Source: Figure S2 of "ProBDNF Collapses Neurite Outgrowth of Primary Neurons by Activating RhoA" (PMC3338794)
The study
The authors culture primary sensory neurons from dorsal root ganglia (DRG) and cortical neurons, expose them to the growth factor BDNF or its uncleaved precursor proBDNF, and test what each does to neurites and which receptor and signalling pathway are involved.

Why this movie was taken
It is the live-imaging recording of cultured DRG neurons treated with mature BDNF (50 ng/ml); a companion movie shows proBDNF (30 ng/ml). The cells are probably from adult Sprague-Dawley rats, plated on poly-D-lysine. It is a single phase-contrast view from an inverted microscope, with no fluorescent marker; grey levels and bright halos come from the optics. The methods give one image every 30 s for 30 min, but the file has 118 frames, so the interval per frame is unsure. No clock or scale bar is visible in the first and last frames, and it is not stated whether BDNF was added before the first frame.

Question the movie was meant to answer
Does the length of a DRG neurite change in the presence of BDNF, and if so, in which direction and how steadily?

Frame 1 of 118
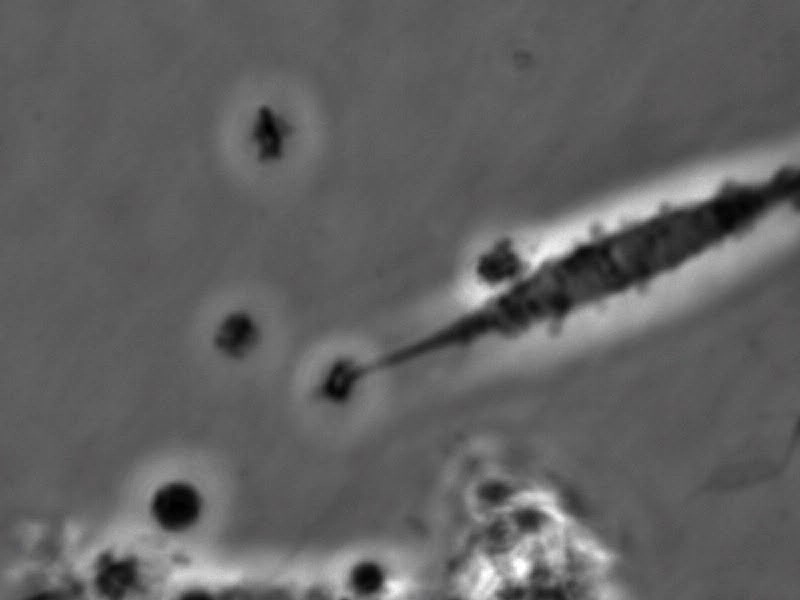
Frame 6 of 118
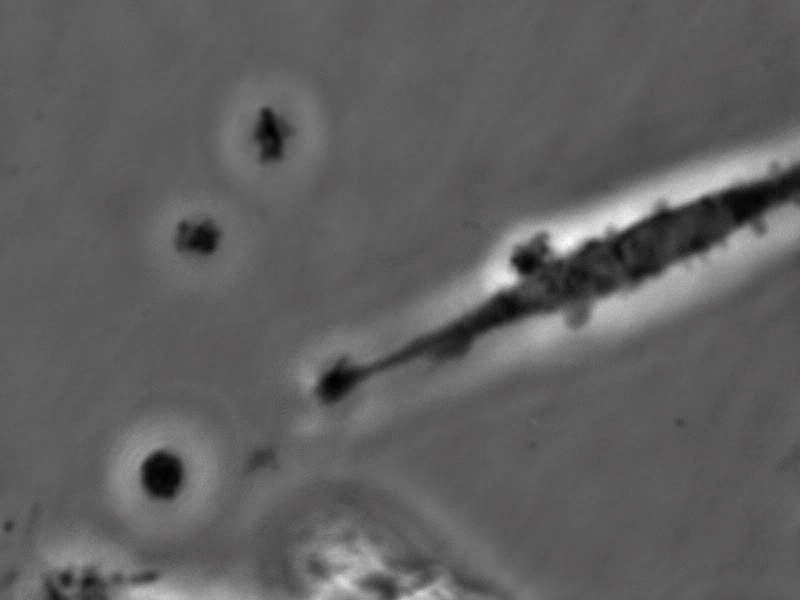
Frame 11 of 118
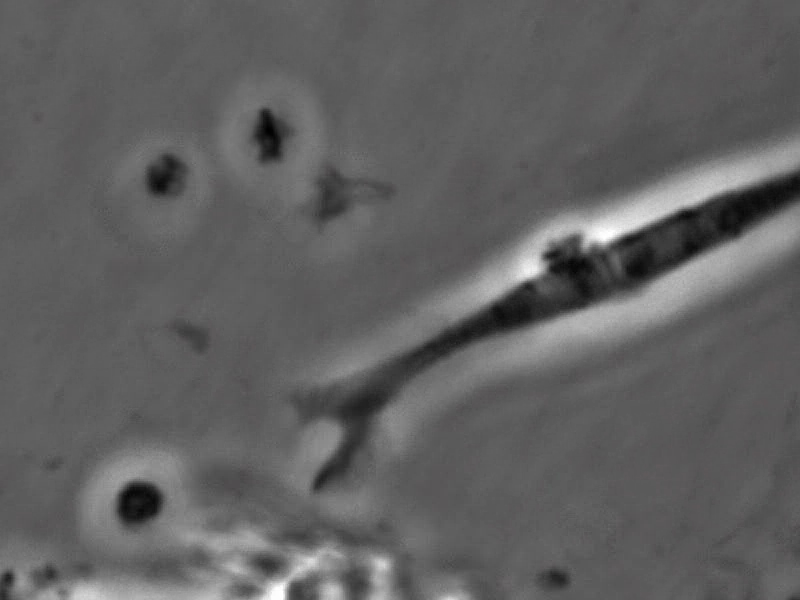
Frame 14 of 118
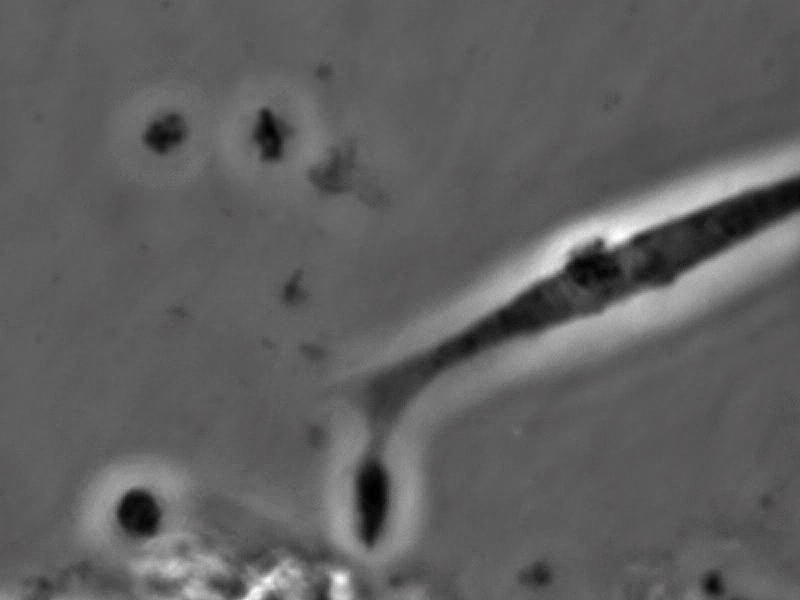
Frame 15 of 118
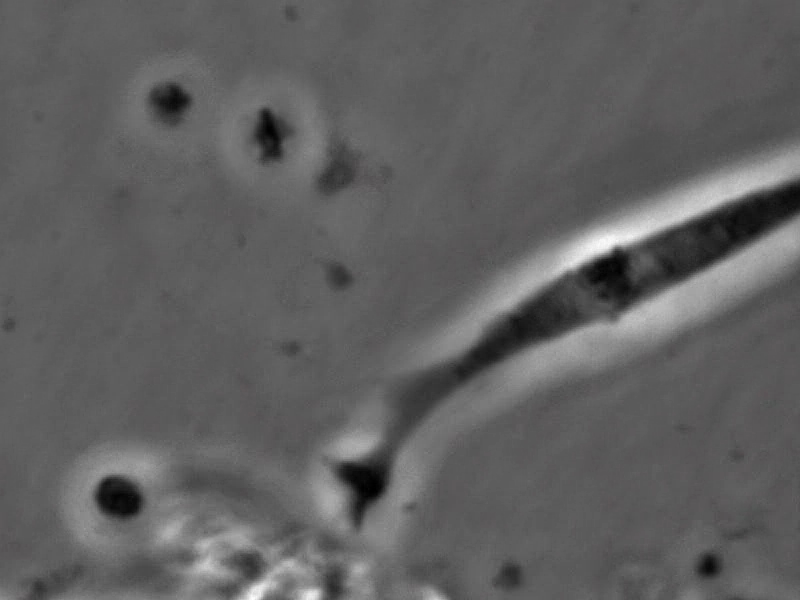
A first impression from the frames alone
The cell alternates between a blebbing, stalled state and a smooth, spreading state, with hints of a third turn at the end. Seen: bumpy flanks with a compact tip at 1-7; smooth flanks with a spread or forked tip at about 11-21; knobbed tip and blebbing flanks at about 24-57; smooth flanks and long outgrowth at about 61-97; bumps return on shaft and spindle from 101, and the tip is knobbed at 118. Both smooth periods coincide with redirection or elongation and the blebbing periods with no net gain. Inference: this looks like switching of the whole cell between two mechanical states, with the second smooth period much longer than the first. A slow contractility cycle that BDNF lengthens, or a spontaneous cycle, would both fit. If so, the early growth and late growth are one behaviour repeated, and a single length measurement depends on phase.

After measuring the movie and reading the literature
Nerve process alternates between bubbling and smooth growth
In one movie, one process in a sensory-nerve culture twice went from a surface covered in tiny bubbles to a smoother one, but only the second time was followed by long growth, and that growth began at the tip while the thick part behind was still bubbling.

What speaks against the idea first. The tests that would establish a mechanical switch, or a BDNF effect on it, cannot be run: there is no untreated movie, no molecular marker, no known time of addition and only one process. Of the tests that can be run, several came out against the first reader. Tip reach and roughness are unrelated over frames 1-57; the negative correlation comes from the single long outgrowth. Only one of two smoothings was followed by net elongation. The late third turn is slight, and the trunk is smooth again by 113-118. The proBDNF movie shows no return to smooth growth, 0 of 1.

What is seen. In this one process, knobs cover the thick segment in frames 1-7, mostly vanish by 9-13, are back by about 30, persist to about 60 and are gone by 76. Roughness runs 0.040, 0.019, 0.045, 0.044, 0.015 against a floor of 0.004-0.008, and the swing survives keyframe-only sampling. The alternation of texture is real. It is not shown for a whole cell, because no cell body is in the field.

It also does not always switch as a unit. In the second smoothing the midpoint passes from tip side to trunk at frames 52, 53, 61, 61, 65, 68 and 80, and the tip advances over 220 px by frame 72 while the proximal trunk is still rough. The onset at 24-31 is weakly graded the same way and visible by eye. The first smoothing and the late turn show no such order. Tip-first is thus 2 of 4 changes and firm in 1. A surface bead reverses twice, near two of the four changes at best.

What is inferred. Contraction-driven blebs, ended by renewed tip adhesion, would fit the second event but were not tested. The first turn has another candidate: a neighbouring mass toward which the tip bends at 9-16 and whose departure coincides with beading at 23-25. Glial identity is not excluded either. A cycle is not shown.

The source. The passages read do not mention blebs. Fig. 1A shows beaded, smooth and again beaded stages without comment; Fig. 5 shows fixed growth cones under proBDNF only.

The literature. Alternation of blebs with actin-rich protrusion is known in migrating cells (PMC5010735), and growth cone stall and resumption in NG108-15 cells (PMC3705140). What is left is one tip-to-trunk release in one process: a lead, not a finding.

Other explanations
1) Neighbour-driven first turn (about 35% for that turn; one event): a large bright mass lies just below at frames 1-23; the tip bends toward it at 9-16 and beads up at 23-25 as it leaves. Against as a general cause: no such mass at the second outgrowth.
2) Whole-process contractility switch, as first written (about 20%): the first smoothing is nearly simultaneous along the trunk, which fits it; against are the 52-80 spread in the second smoothing and no correlation in 1-57.
3) Delayed BDNF action (about 15%, compatible with the above): net growth after 58 fits; the first smoothing and late bumps do not need it; no control movie and unknown time of addition.
4) Stress, light or mechanical blebbing with recovery (about 15%): untested.
5) Glial (Schwann-like) cell rather than a neurite (about 25%, separate question): no marker, no cell body in view.
6) Focus or compression artefact (<3%): main swing survives keyframe-only sampling.

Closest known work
Nearest opened: PMC5010735 (passages): zebrafish mesendoderm cells alternate runs with actin-rich protrusions and tumbles with enhanced blebbing. Same: blebs go with poor progress. Differs: migrating embryonic cells; here the tip reorients in the smooth phase.
PMC3705140 (passages): NG108-15 growth cones pull back, or halt by 'fold collapse' and can resume. Same: stall and resume. Differs: the passages read mention no shaft blebbing.
PMC4773234 (passages): mesenchymal precursors bleb spontaneously, with lamellipodia plus blebs; blebbistatin reduces it. Differs: cell type.
PMC3522601 (passages): Schwann cells change motile shape within half an hour; bears on identity.
Abstracts only: PMC5741660 (actin waves, base to tip, transient retraction), PMC10250368 (Drosophila boutons by blebbing), PMC10329692 (SH-SY5Y recover from blebbing), PMC4328143 (stochastic switch to stable-bleb motility).
Left as new: only the tip-to-trunk loss of bumps during one outgrowth in one DRG-culture process.

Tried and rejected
Opening-based protrusion count: misses the visible blebs in frames 1-7, so not used. Edge residual: confounded by tilt at 14-23. Pooled tip-roughness correlation: comes wholly from frames after 57. Tip-first as a general rule: rejected by the per-transition test. Bead reversal as a state marker: 2 of 4 at best. Fixed-particle drift: centroid range 251-294 px is contaminated by a passing particle; first and last five frames differ by about 5 px in x and 2 in y. Frame interval from Fig. 1A: only one panel matches. Roughness in S1: contaminated by debris.

